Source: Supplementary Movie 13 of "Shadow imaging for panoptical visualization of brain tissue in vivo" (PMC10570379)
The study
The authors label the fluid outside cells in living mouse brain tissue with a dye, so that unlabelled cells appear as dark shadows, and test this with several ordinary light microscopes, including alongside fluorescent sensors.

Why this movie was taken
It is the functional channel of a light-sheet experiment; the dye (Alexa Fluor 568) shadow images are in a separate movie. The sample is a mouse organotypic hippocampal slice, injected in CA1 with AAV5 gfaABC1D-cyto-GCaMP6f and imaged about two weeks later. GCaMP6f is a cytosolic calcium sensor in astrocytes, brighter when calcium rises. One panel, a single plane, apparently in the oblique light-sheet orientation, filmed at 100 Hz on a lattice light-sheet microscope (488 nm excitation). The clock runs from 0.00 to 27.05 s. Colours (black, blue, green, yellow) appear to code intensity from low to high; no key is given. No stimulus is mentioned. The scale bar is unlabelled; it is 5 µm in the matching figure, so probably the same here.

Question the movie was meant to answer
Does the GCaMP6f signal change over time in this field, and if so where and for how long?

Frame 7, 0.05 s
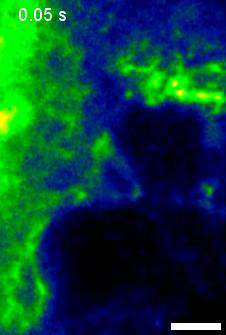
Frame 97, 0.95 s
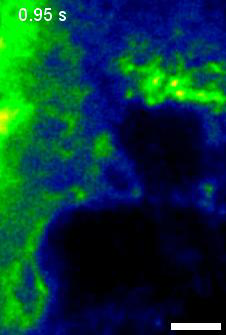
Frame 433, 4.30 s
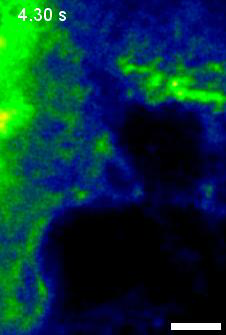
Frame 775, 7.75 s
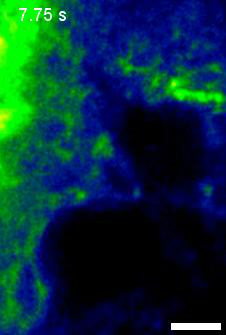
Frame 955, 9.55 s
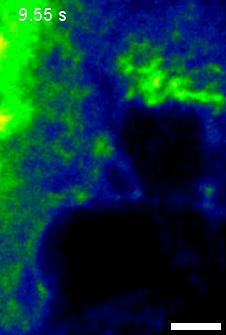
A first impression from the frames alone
The same swelling starts two events; only the second strongly recruits the far end of the twig. Seen: both events begin in the swelling (about 0.3 s and 7.9 s). The twig follows weakly the first time. The second time its far end, nearly 4 µm away, becomes a hot spot as bright as the source by 10.8-11.6 s. Established: passive spread from one source weakens with distance, while IP3 receptor or entry-based amplification can be regenerative. Inference: the twig was primed by the first event or crossed a threshold, so a fixed source shows all-or-none-like reach.

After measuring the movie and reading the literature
Second calcium rise travels farther than the first
In one astrocyte process, two calcium rises began at about the same swelling; the first faded along a thin side branch, but the second, no stronger at the swelling but longer, moved outward as a slow front (about 3 µm per second) and stayed strong to the branch's far end about 3 µm away.

What cannot be tested comes first: this is one process with two events, the first already under way when filming starts, and no perturbation. Mechanism and priming are therefore untested.

What is seen is clear. Both rises are earliest in the same swelling, to within about 0.4 µm. The first peaks at 1.55 s and fades along the thin twig: 97 display units above quiet at the swelling, 44 at the far end, 21 at the tip. The second reaches half-height at 8.85 s in the swelling and 10.0 s at the far end, about 3.3 µm away, without fading: 81 units, then 97. The front moves at about 3.4 µm/s. The swelling is slightly dimmer in the second event (196 against 207), the far end much brighter (206 against 157). No colour scale or shared gain can reverse that rank. Bystander structures do not join, and drift is under half a pixel.

Passive following was tested in three ways, each given the real, longer time course of the second event. A one-pole filter fitted to the first event under-predicts the far end 2.6-fold, though it succeeds in two control regions. Adding the lobe and spot as sources leaves 2.7-fold. A diffusion cable predicts dF/F 0.26 where 0.73 is observed, and even a lossless cable stays below the data, 0.55 against up to 0.74. These use display-scaled intensities with an unknown offset.

Something therefore added signal along the way in 1 of 2 events. Local amplification, a propagating rather than abortive wave, is the best inference (about 65%). Against it, a second branch is recruited too, and the twig flares alone at 20.2 s without the swelling; an external or out-of-plane trigger sweeping the domain remains open (about 28%). The first event's far-end response is graded, so all-or-none is not supported. In living mice, higher prior calcium went with less propagation, which is no help to priming.

The paper plots two similar transients from this process (Fig. 3i), matching the swelling side rather than the far end, and describes only short-lived signals. Its time bar conflicts with the movie clock, so speeds are provisional. The supplements add nothing.

Node-initiated events that stay confined or spread are known in this preparation (PMC7170846). What is left as new is one matched pair with opposite decrement in the same twig: a new case of a known kind, unrepeated.

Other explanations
1. A wider external or out-of-plane trigger swept the upper-left domain in event 2 (about 28%). For: second branch joins, domain-wide d2/d1 gradient, local flare at 20.2 s. Against: continuous front beginning at the swelling. Not testable in one plane.
2. Passive spread plus the longer source plateau of event 2 (about 4%). For: the swelling stays high about 3 s; arrival times alone suit diffusion (inference). Against: filter, multi-source and cable models, all of which take the longer plateau into account, and the lossless bound. The cable is 1D and assumes a linear sensor; full 3D geometry was not modelled.
3. Display, focus, drift, saturation or deconvolution artefact (about 3%). Against: rank reversal, stable registration, bystanders unchanged. Absolute dF/F is not recoverable.
4. Priming by event 1, the first reader's version (a sub-case of the best explanation, not separable with 2 events). Analogy against: in vivo, higher prior calcium went with less propagation in low-arousal events.

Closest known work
Nearest: PMC7170846 (passages opened), organotypic slices, GCaMP6s. Most events stay in one node; others start at a node and spread via shafts; the neighbour/initiator amplitude ratio follows shaft width, not length. Same: node origin, confined and spreading events, wave reading, and the same caveat about sequential external activation. Left as new: two successive events from one swelling with opposite decrement along the same, unchanged twig, which fixed shaft width alone would not explain (inference); n=1 pair.
PMC11649242 (opened): whole-cell surge above about 23% of arbor active, needing IP3R2; different scale, evoked.
PMC11089000 (opened): events either propagate to the soma or fade, depending on arousal and prior calcium; different scale and direction, and higher prior calcium reduces propagation.
PMC4300085 (opened): model of abortive versus propagating IP3 receptor waves; not astrocyte data.
PMC6726244, PMC10013067: abstract openings only.

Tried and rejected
- Colour-scale artefact: rejected by rank reversal and gamma tests.
- Drift or global gain: rejected.
- One-pole following of the swelling: rejected for twig and far end, accepted for lobe and spot. A joint fit of both events also misses (far end obs 37 and 82, pred 58 and 60).
- Multi-source following: rejected (far 2.66, mid 1.79, upper 3.52, branch 1.78).
- 1D cable diffusion: fails event 1 to event 2, and in reverse over-predicts event 1 (far end obs 0.34, pred 0.63); lossless bound exceeded. The reverse test does not by itself favour amplification.
- Twig-specific recruitment: rejected; the whole upper-left domain joins.
- Fixed-source-only control of the twig: weakened by the 20.2 s flare.
- All-or-none: not supported, graded response in event 1.
- Fig. 3i ROI 2 as the far end: not supported, r 0.59.
- Movie 11 slow-change measure: not informative; its maximum was not inspected.

